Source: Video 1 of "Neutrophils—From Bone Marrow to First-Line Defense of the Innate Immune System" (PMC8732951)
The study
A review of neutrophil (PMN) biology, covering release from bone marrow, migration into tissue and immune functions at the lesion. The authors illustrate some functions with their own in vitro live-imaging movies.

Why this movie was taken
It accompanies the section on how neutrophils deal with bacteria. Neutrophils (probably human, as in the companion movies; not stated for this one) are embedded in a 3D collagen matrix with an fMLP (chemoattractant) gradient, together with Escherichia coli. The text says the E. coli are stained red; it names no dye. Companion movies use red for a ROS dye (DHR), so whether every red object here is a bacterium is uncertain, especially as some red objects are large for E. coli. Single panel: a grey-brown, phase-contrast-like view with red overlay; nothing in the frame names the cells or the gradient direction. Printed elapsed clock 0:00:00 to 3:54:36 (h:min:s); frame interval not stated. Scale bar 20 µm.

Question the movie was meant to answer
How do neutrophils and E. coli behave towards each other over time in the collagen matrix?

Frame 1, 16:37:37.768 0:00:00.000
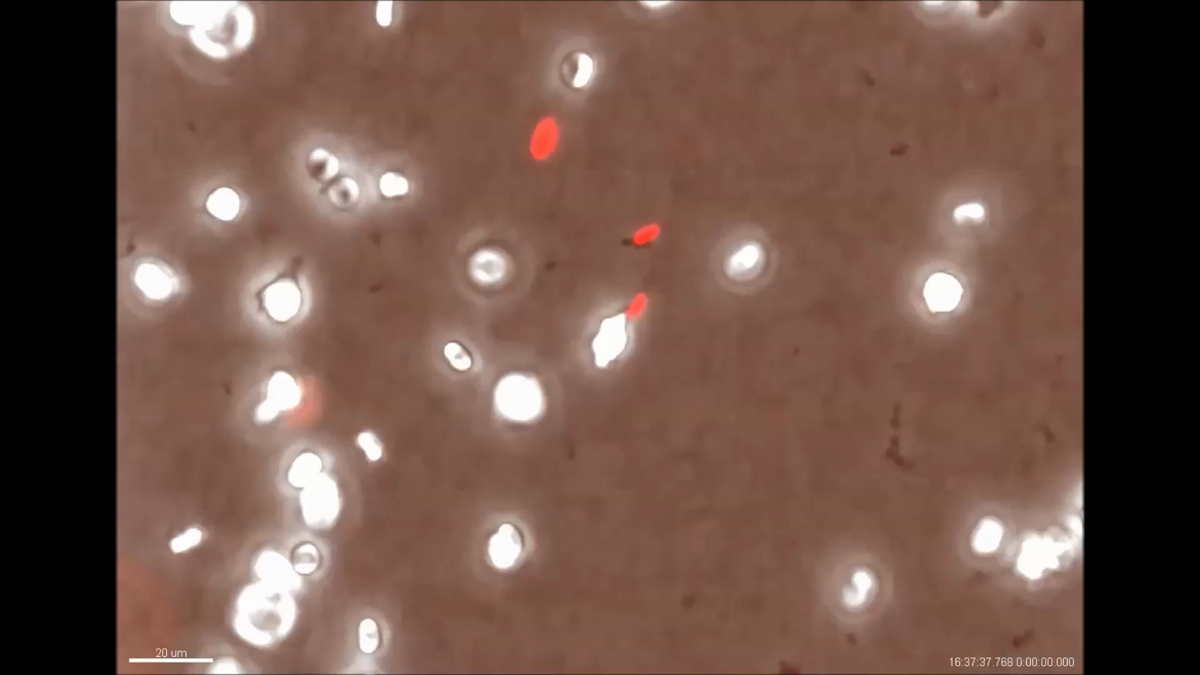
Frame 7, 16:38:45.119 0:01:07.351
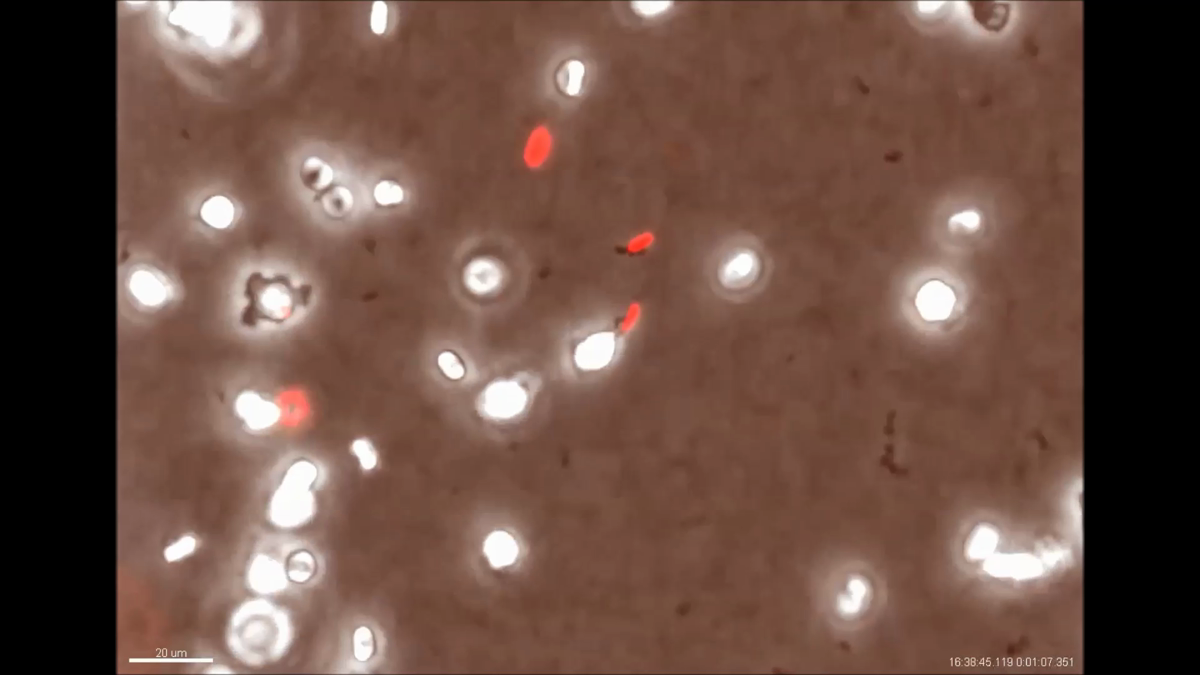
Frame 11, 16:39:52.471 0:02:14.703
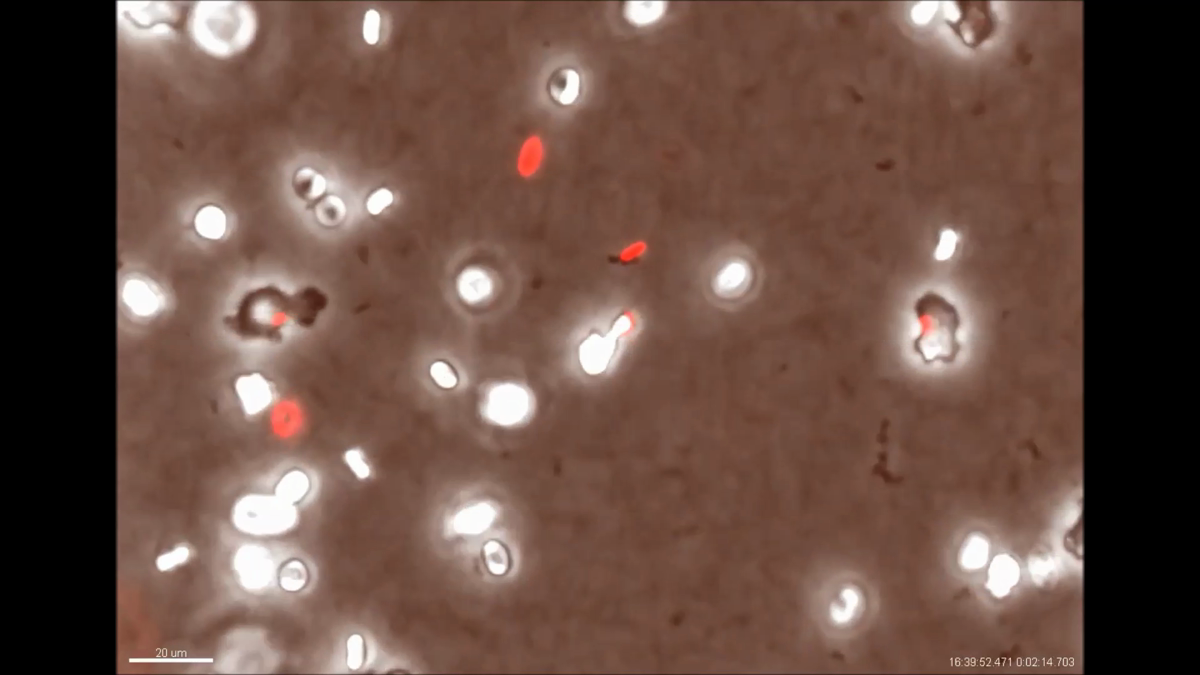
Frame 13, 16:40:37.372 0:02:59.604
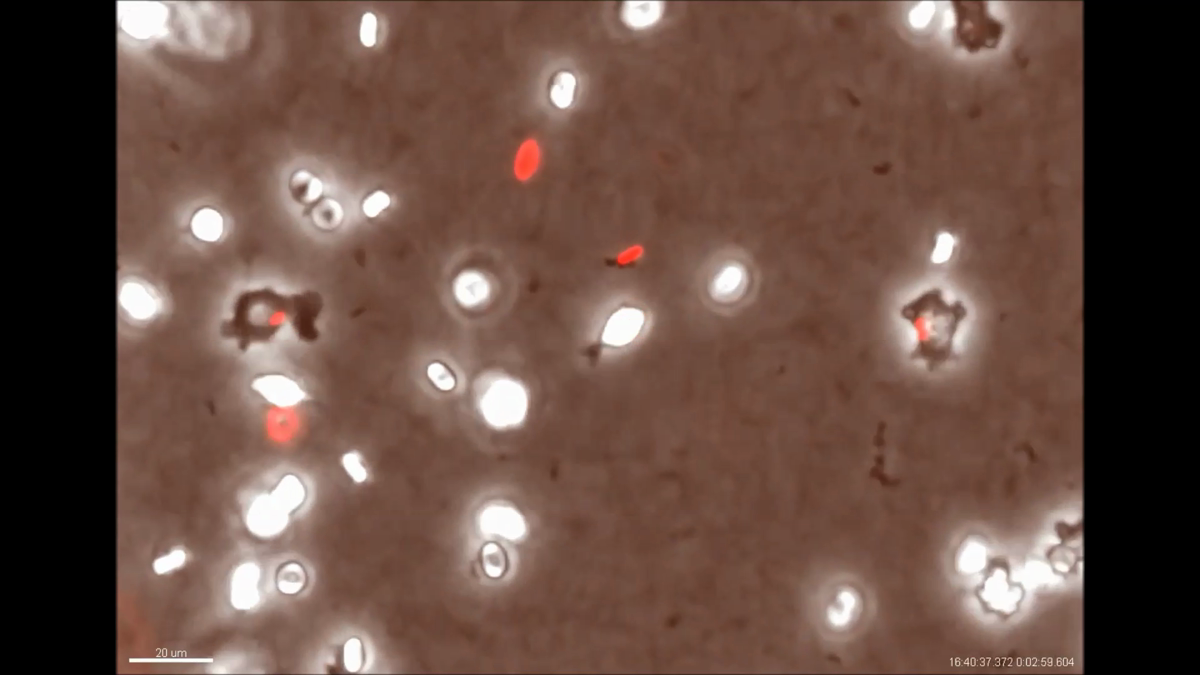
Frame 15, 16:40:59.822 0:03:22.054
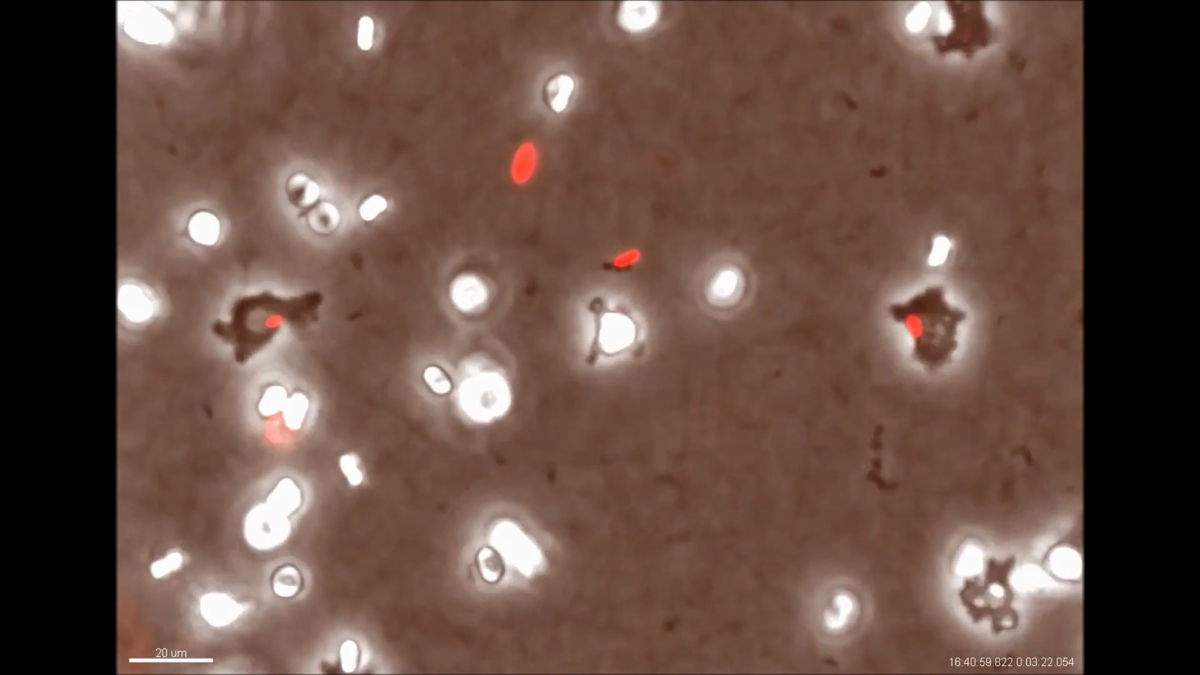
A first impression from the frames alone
The large ring-like target may be a small bacterium out of focus, which would change the meaning of its failed uptake. The ring-like body is blurred at first, then ring-shaped. Its blurred neutrophil neighbour shows that the field holds cells at other depths. At the very end a compact free stained body turns into a wider, fainter, ring-like patch as it blurs, so this movie shows directly that defocus can enlarge and hollow a stained object. The sharply focused neutrophil may have spread below or above a target it could not reach, instead of rejecting a large particle. This would also ease the puzzle of stained bodies too big for E. coli.

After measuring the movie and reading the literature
The big red ring is probably a blurred bacterium
One large red ring that a neutrophil touched and left is probably a smaller stained object lying off the focal plane, so this movie cannot be used as evidence that the cell rejected a large target.

What could not be tested comes first. There is no z-stack, the ring was never seen in focus, and its brightening between frames 1 and 7 did not conserve red (sector flux 16.5k to 31k). The case is therefore one of likeness, for one object and one encounter.

A neutrophil spreads beside a large red ring, overlaps it and leaves without it. Read plainly, it refused a target nearly its own size. The movie offers a duller reading. A small free stained body, the only one that could be followed from compact to wide, is 3.4 µm across until frame 701 and 9.3 µm by frame 755, hollow, with its summed red still near 27-37k. It widened and narrowed again on the way, while the round cell beside it stayed sharp. Defocus made that ring.

The target looks much the same: 7-9 µm, hollow, with a profile close to the blurred body and unlike the compact one. Modelled as a short rod blurred by the late body's defocused image, it fits better than an in-focus annulus in four of five frames, but not in frame 43. No outlined particle is seen there in phase contrast, and its late total red is of the order of single rods. Only two red bodies in the sampled frames are hollow, this one and the late one. The elongated free body widened slightly as it faded without becoming hollow; its early size is inflated by clipping. Video 6 holds a broad red disc and slit-marked bodies beside sharp rods.

Early on, the ring holds three to four times the late body's red, so it may be a pair, a chain or another small stained object. A true hollow particle keeps about 10%.

That the neutrophil missed its target because of height is untested. Its edges were sharp at frames 21-25, but blurred at 27-33 while it still lay beside the ring, so the cell changed height too. The ring stayed put although the cell turned an unstained rod nearby; a bacterium trapped in collagen would also stay. A miss and a failed uptake are about equally likely.

The source calls the movie phagocytosis of red-stained E. coli; Figures 6 and 7, both opened, do not show it. Rings from off-focus bacteria are known and used to measure height (PMC6202419). What remains is a caution: do not count this target as a rejected large particle.

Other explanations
1. True 8-10 µm hollow particle in plane (10%): for, in-focus annulus ties at frame 43 and early red is high; against, no phase outline, worse fit in 4 of 5 frames.
2. Stained erythrocyte lying flat (8%): size and pale centre fit; erythrocyte-like bodies here are phase-bright and unstained.
3. ROS-dye-filled cell remnant (3%): source names red as E. coli; no cell outline.
4. Bleaching alone (<2%): it fades the ring, but the hole is present from frame 7.
5. Clipping (<2% for the ring): peak 82-117 outside frame 25 (147, over the dark cell) against a clipped level of about 148. Clipping does inflate the elongated body: 7.3 to 3.4 µm as it fades to frame 633.
6. For the behaviour: touched, off-plane, not taken up, for instance trapped in collagen (about 45%, as likely as a miss). A single plane cannot separate them.

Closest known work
Nearest: PMC6202419 (opened in part): off-focus fluorescent bacteria show diffraction rings whose diameter measures height. Same optical effect; there calibrated, in swarms, no phagocytes.
PMC4659942 (opened in part): E. coli depth from defocus patterns in phase contrast; different contrast.
PMC4557086 (opened in part): rings of out-of-focus fluorescent particles for 3D tracking.
PMC8589351 (opened in part): same group's collagen assay; no bacteria in the passages read.
PMC9822988 (search opening only): neutrophils given single E. coli or beads.
Left as new: only the caution about this one target in this movie.

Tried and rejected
Size table of a check (wrong scale). Edge sharpness of a check (red pixels contaminated the contact-cell mask at 23-27), replaced by a check with red excluded; same pattern. Ring position at frames 15-19 (bright cell overlaps). Ring flux across frames 1-11: came out against conservation. Ring flux also rises from 84k (frame 7) to 166k (frame 25) and falls to 127k (43), changing with the cell or halo behind it, so early totals are unreliable. Image model of a check: not decisive at frame 43. Depth not computed (objective unknown). The first script of the image model failed (part C) and was rerun.

